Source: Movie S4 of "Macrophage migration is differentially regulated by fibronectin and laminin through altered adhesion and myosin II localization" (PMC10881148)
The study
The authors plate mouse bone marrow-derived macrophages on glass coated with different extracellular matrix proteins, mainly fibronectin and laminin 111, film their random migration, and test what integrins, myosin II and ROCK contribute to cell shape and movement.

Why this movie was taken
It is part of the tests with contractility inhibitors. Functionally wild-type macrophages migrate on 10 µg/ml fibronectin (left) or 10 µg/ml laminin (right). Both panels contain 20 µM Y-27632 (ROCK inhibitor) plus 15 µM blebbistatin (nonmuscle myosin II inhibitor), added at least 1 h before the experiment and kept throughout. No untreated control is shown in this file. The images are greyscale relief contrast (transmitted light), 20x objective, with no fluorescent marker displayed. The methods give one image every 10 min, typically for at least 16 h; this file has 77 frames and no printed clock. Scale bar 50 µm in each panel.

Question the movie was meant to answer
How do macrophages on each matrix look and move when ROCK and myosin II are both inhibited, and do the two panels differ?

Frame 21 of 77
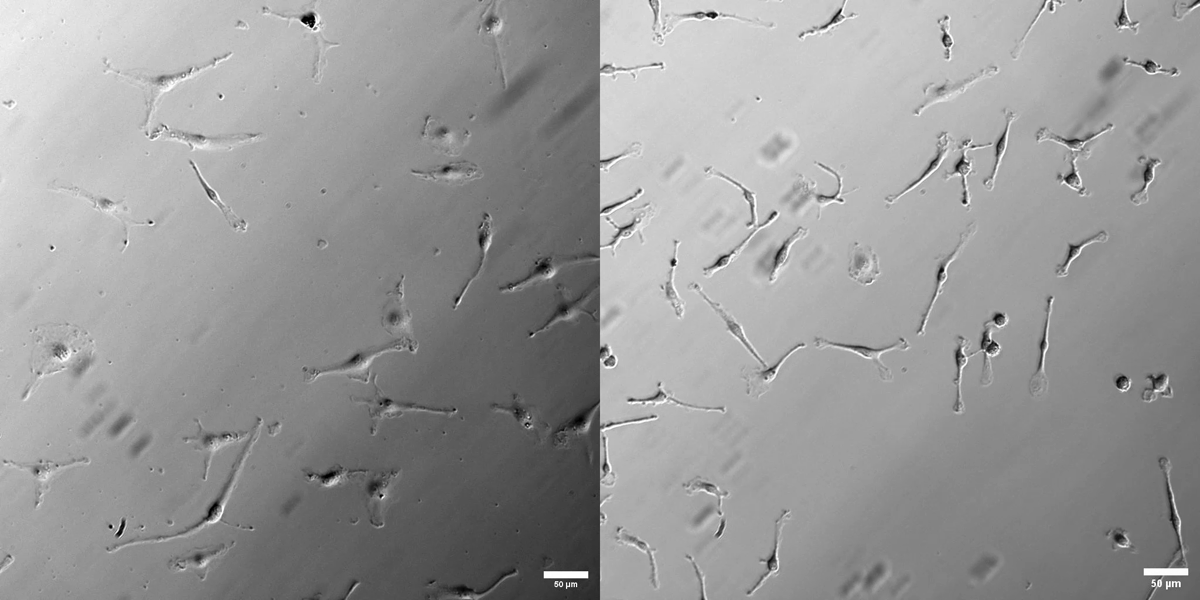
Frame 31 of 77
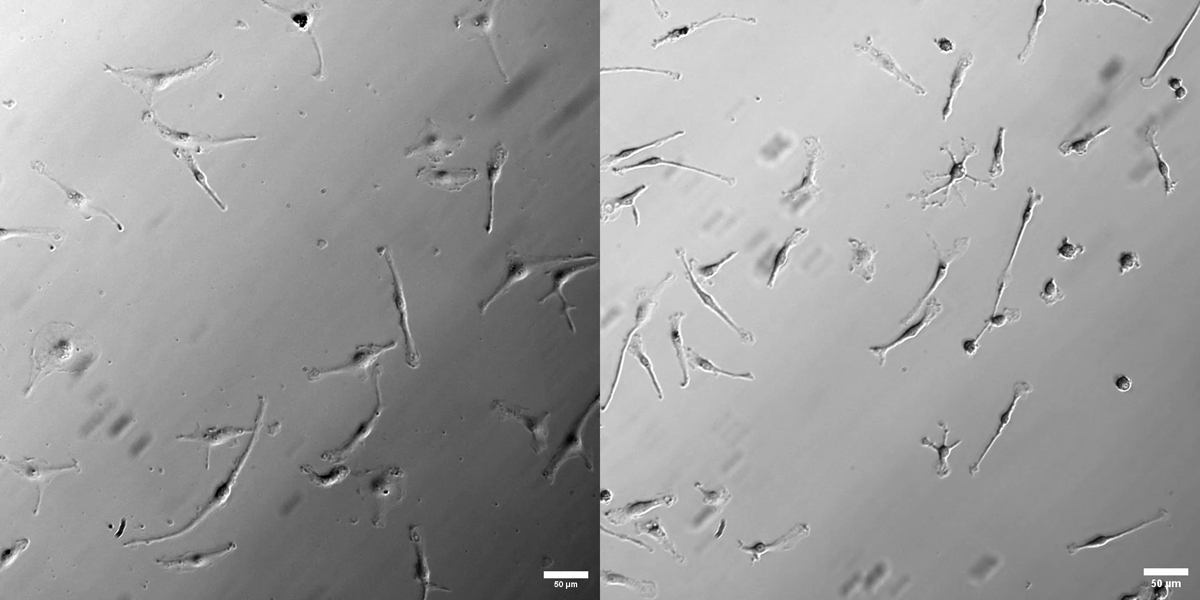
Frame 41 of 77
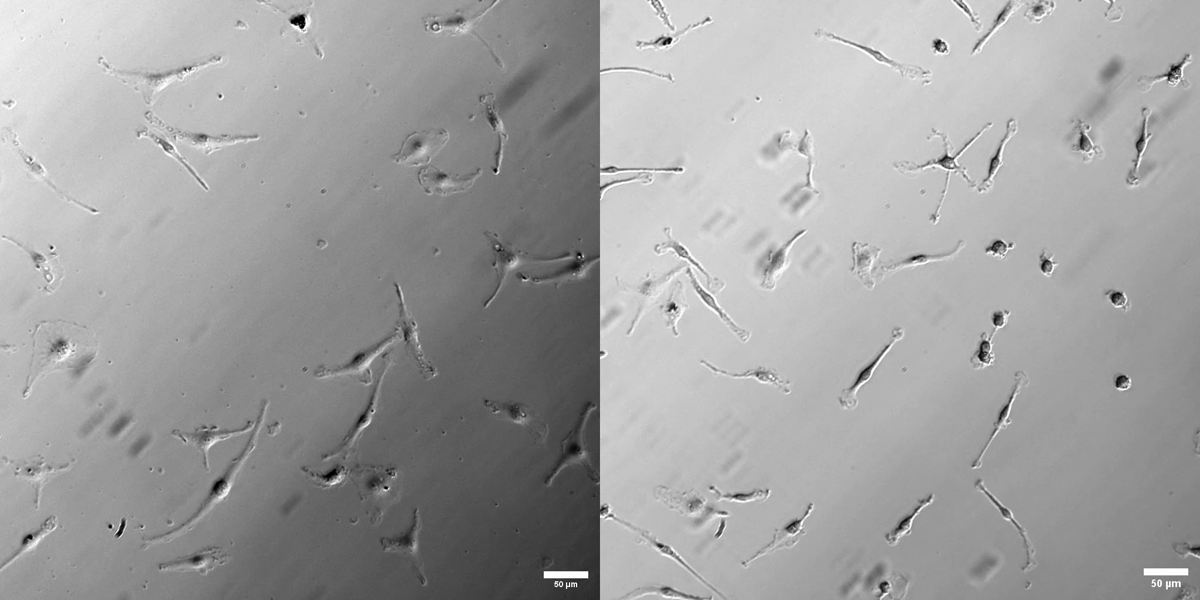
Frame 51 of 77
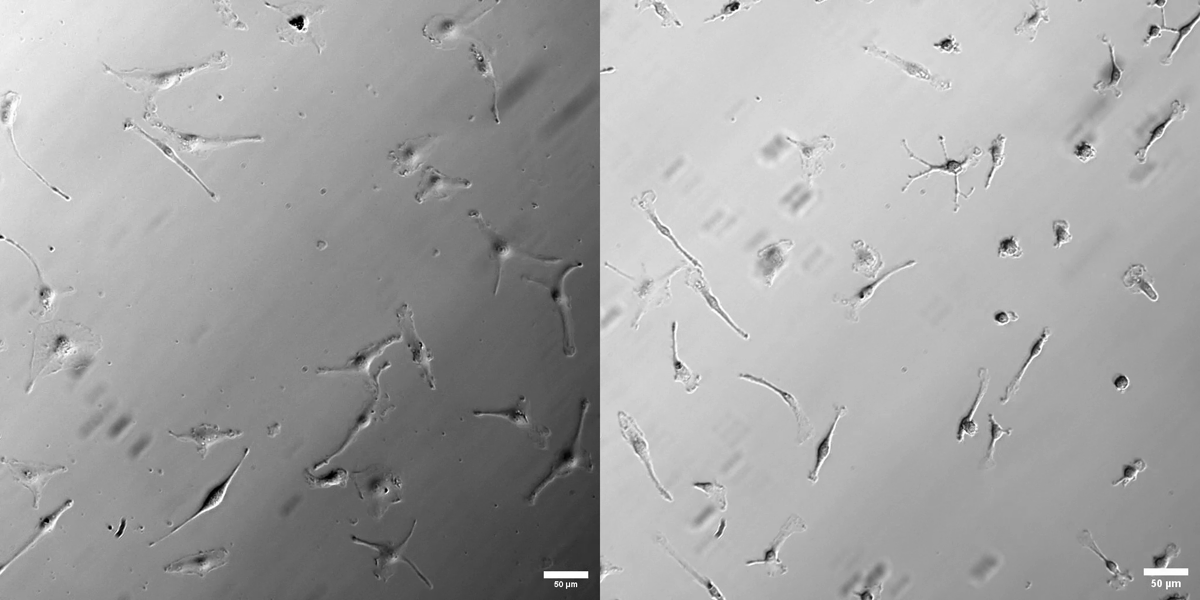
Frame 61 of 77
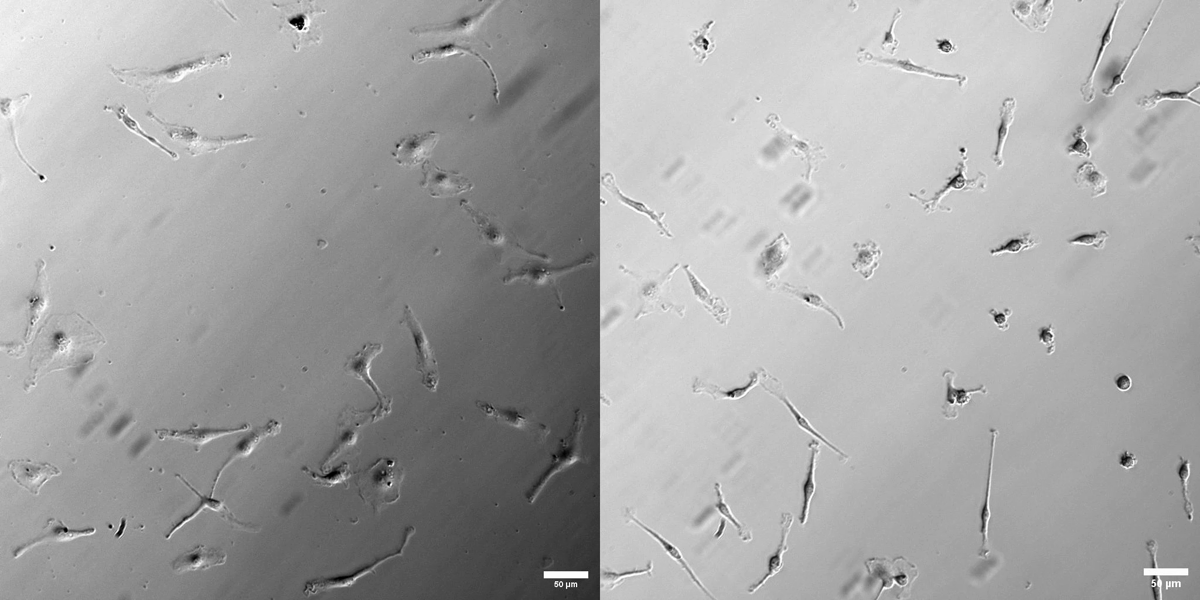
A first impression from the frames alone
Two separate laminin macrophages meet, then repeatedly stretch apart, recoil and travel as a pair joined by a strand. Seen: after contact (about frames 20-24) two bodies separate along a thin strand to about 160 µm (frames 28-33) and return to lie side by side (37-43). They share lamellae as a doublet (46-52), stretch again to about 90 µm (54-56), merge into one outline (61-67) and part again by frame 76. Known: macrophages can form membrane tethers, tunnelling nanotubes and multinucleate cells. Inference: the link forms by contact, bears load and lasts many hours, so two cells behave as one elastic unit with alternating leaders. Rejoining while myosin II is inhibited suggests passive tether elasticity or crawling along the strand. Relief contrast cannot show cytoplasmic continuity, and a third cell nearby makes identities less certain in the last frames.

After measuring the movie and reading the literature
Two crawling macrophages repeatedly stretch apart and rejoin
On laminin with two contractility drugs, one pair of separate mouse macrophages met and stayed together for hours, stretching apart on a strand three times and rejoining twice, while looser versions of this were seen with one drug and with none.

What cannot be tested comes first: relief contrast at about 10-min spacing shows neither membrane continuity nor force, and this is one pair.

On laminin with ROCK and myosin II inhibited, two initially separate macrophages meet and stay together to the end. Followed from frame 1, the rounder cell (P) moves alone and has its partner (B) beside it by frames 19-20. Their distance rises to 164 µm at frame 31, falls to 16 by 37, rises to 93 at 56, falls to 13 by 59 and reaches 107 at 76: three separations, two rejoinings. A strand is measurable in 18 of 18 scored separated frames, and in none of 9 readings between an unlinked pair. Duplicate frames and drift do not explain it.

Several results narrow the first reader's story. The first strand, frames 20-25, joins B to another cell, A, which lets go; the stationary cell is also linked briefly and released. Fusion is not shown, and the bodies could have swapped after frame 37. Closing is about as fast as opening, so a passive spring is not indicated. Independent walkers rarely reproduce the rejoinings, but other neighbours in the same panel stay close for tens of frames without a lasting strand, so nearness alone means little. None of those three groups shows the stretch cycle.

The simplest account, inferred, is sticky contact plus crawling. Each cell pulls with its own front, a slow-to-release process stretches, and when one front fails that cell shortens back. A lamella along the strand at 30-34 suits a cell process. In untreated S1 one cell stretches from a ball-like neighbour to about 91 µm, lets go, returns without a strand and stretches again. In S3, with blebbistatin, two strand-joined bodies come back together. So it is not exclusive to the double treatment; whether the drugs lengthen such links is untested. Single-cell slingshot is reduced by blebbistatin (Fig. 4E), so what shortens the strand here remains open.

The paper pictures this pair in Fig. 5A, yellow arrowhead, as an individual cell and without comment. Figs 3 and 4 describe single cells; the supplement pages viewed do not show this experiment. The nearest paper opened, PMC9030013, already has contact-formed strands stretched by migration, recoil after breakage and more of them with Y-27632. Unretracted tails in Rho-pathway-inhibited monocytes are also known. What is left is repeated rejoining over hours in one macrophage pair. Two-colour dyes, faster imaging, strand cutting and pair counts per condition would decide.

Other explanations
1) A lasting membrane bridge or nanotube acting as an elastic tether, about 17%. For: forms at contact, straight (path ratio 0.89-1.06), present in 18 of 18 scored frames; Y-27632 raises nanotubes in other cells. Against: branch-like, carries a lamella, no fast recoil signature. Decisive tests (dye transfer, cutting) cannot be run on this file.
2) Ordinary neighbours meeting again by chance, about 7%. For: other neighbours stay close for tens of frames without a strand; S1 shows return without a strand. Against: strand in 18 of 18 separated frames.
3) Incomplete division of sisters, under 3%: the cells are separate from frame 1.
4) One cell dragging a dead or passive neighbour, about 3%: P moves alone at 1-18 and makes lamellae at 27-30.
5) Duplicate frames, drift or body swap, under 2%: none changes the separation curve.

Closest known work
Nearest, PMC9030013 (opened): mesothelioma cells on fibres meet, move apart, stretch a nanotube that thins, breaks and recoils 'similar to an overstretched elastic band'; Y-27632 increased nanotubes. Same: contact-formed, movement-stretched link, ROCK inhibition. Differs: cancer cells; ends in breakage in the passages read. Left as new: macrophages on laminin, and repeated rejoining instead of breakage, in one pair.
PMC5561213 (opened): macrophage nanotubes, including contact-then-separation as a known route; no stretch cycles in passages read.
PMC11426248 (opened): Y-27632 gives longer, substrate-attached nanotubes in retinal pigment cells (30 against 12.5 µm).
PMC4848558 (opened): Y-27632 gives monocytes elongated trailing ends; abstract reports Rho-deficient macrophages fail to retract tails; single cells.
PMC4398973 (opened): colliding fly hemocytes couple by a transient adhesion, build tension, recoil and part; brief, ends in repulsion.

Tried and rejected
Drift and repeated frames as cause. Sister-cell origin. One unbroken strand from frame 20: rejected, the first joins A-B. Faster elastic recoil: not found. Exclusive to the double drug: rejected. Free-walker test: run, but weakened by neighbours that stay close unlinked and by using this pair's own steps; the 12-frame return from 93 µm is p=0.12. Ridge could not be scored near contact (nan), including one A-B and one S-pair frame. Needed and not possible here: dye transfer, strand cutting, sub-minute imaging. Not done: pair counts per condition.

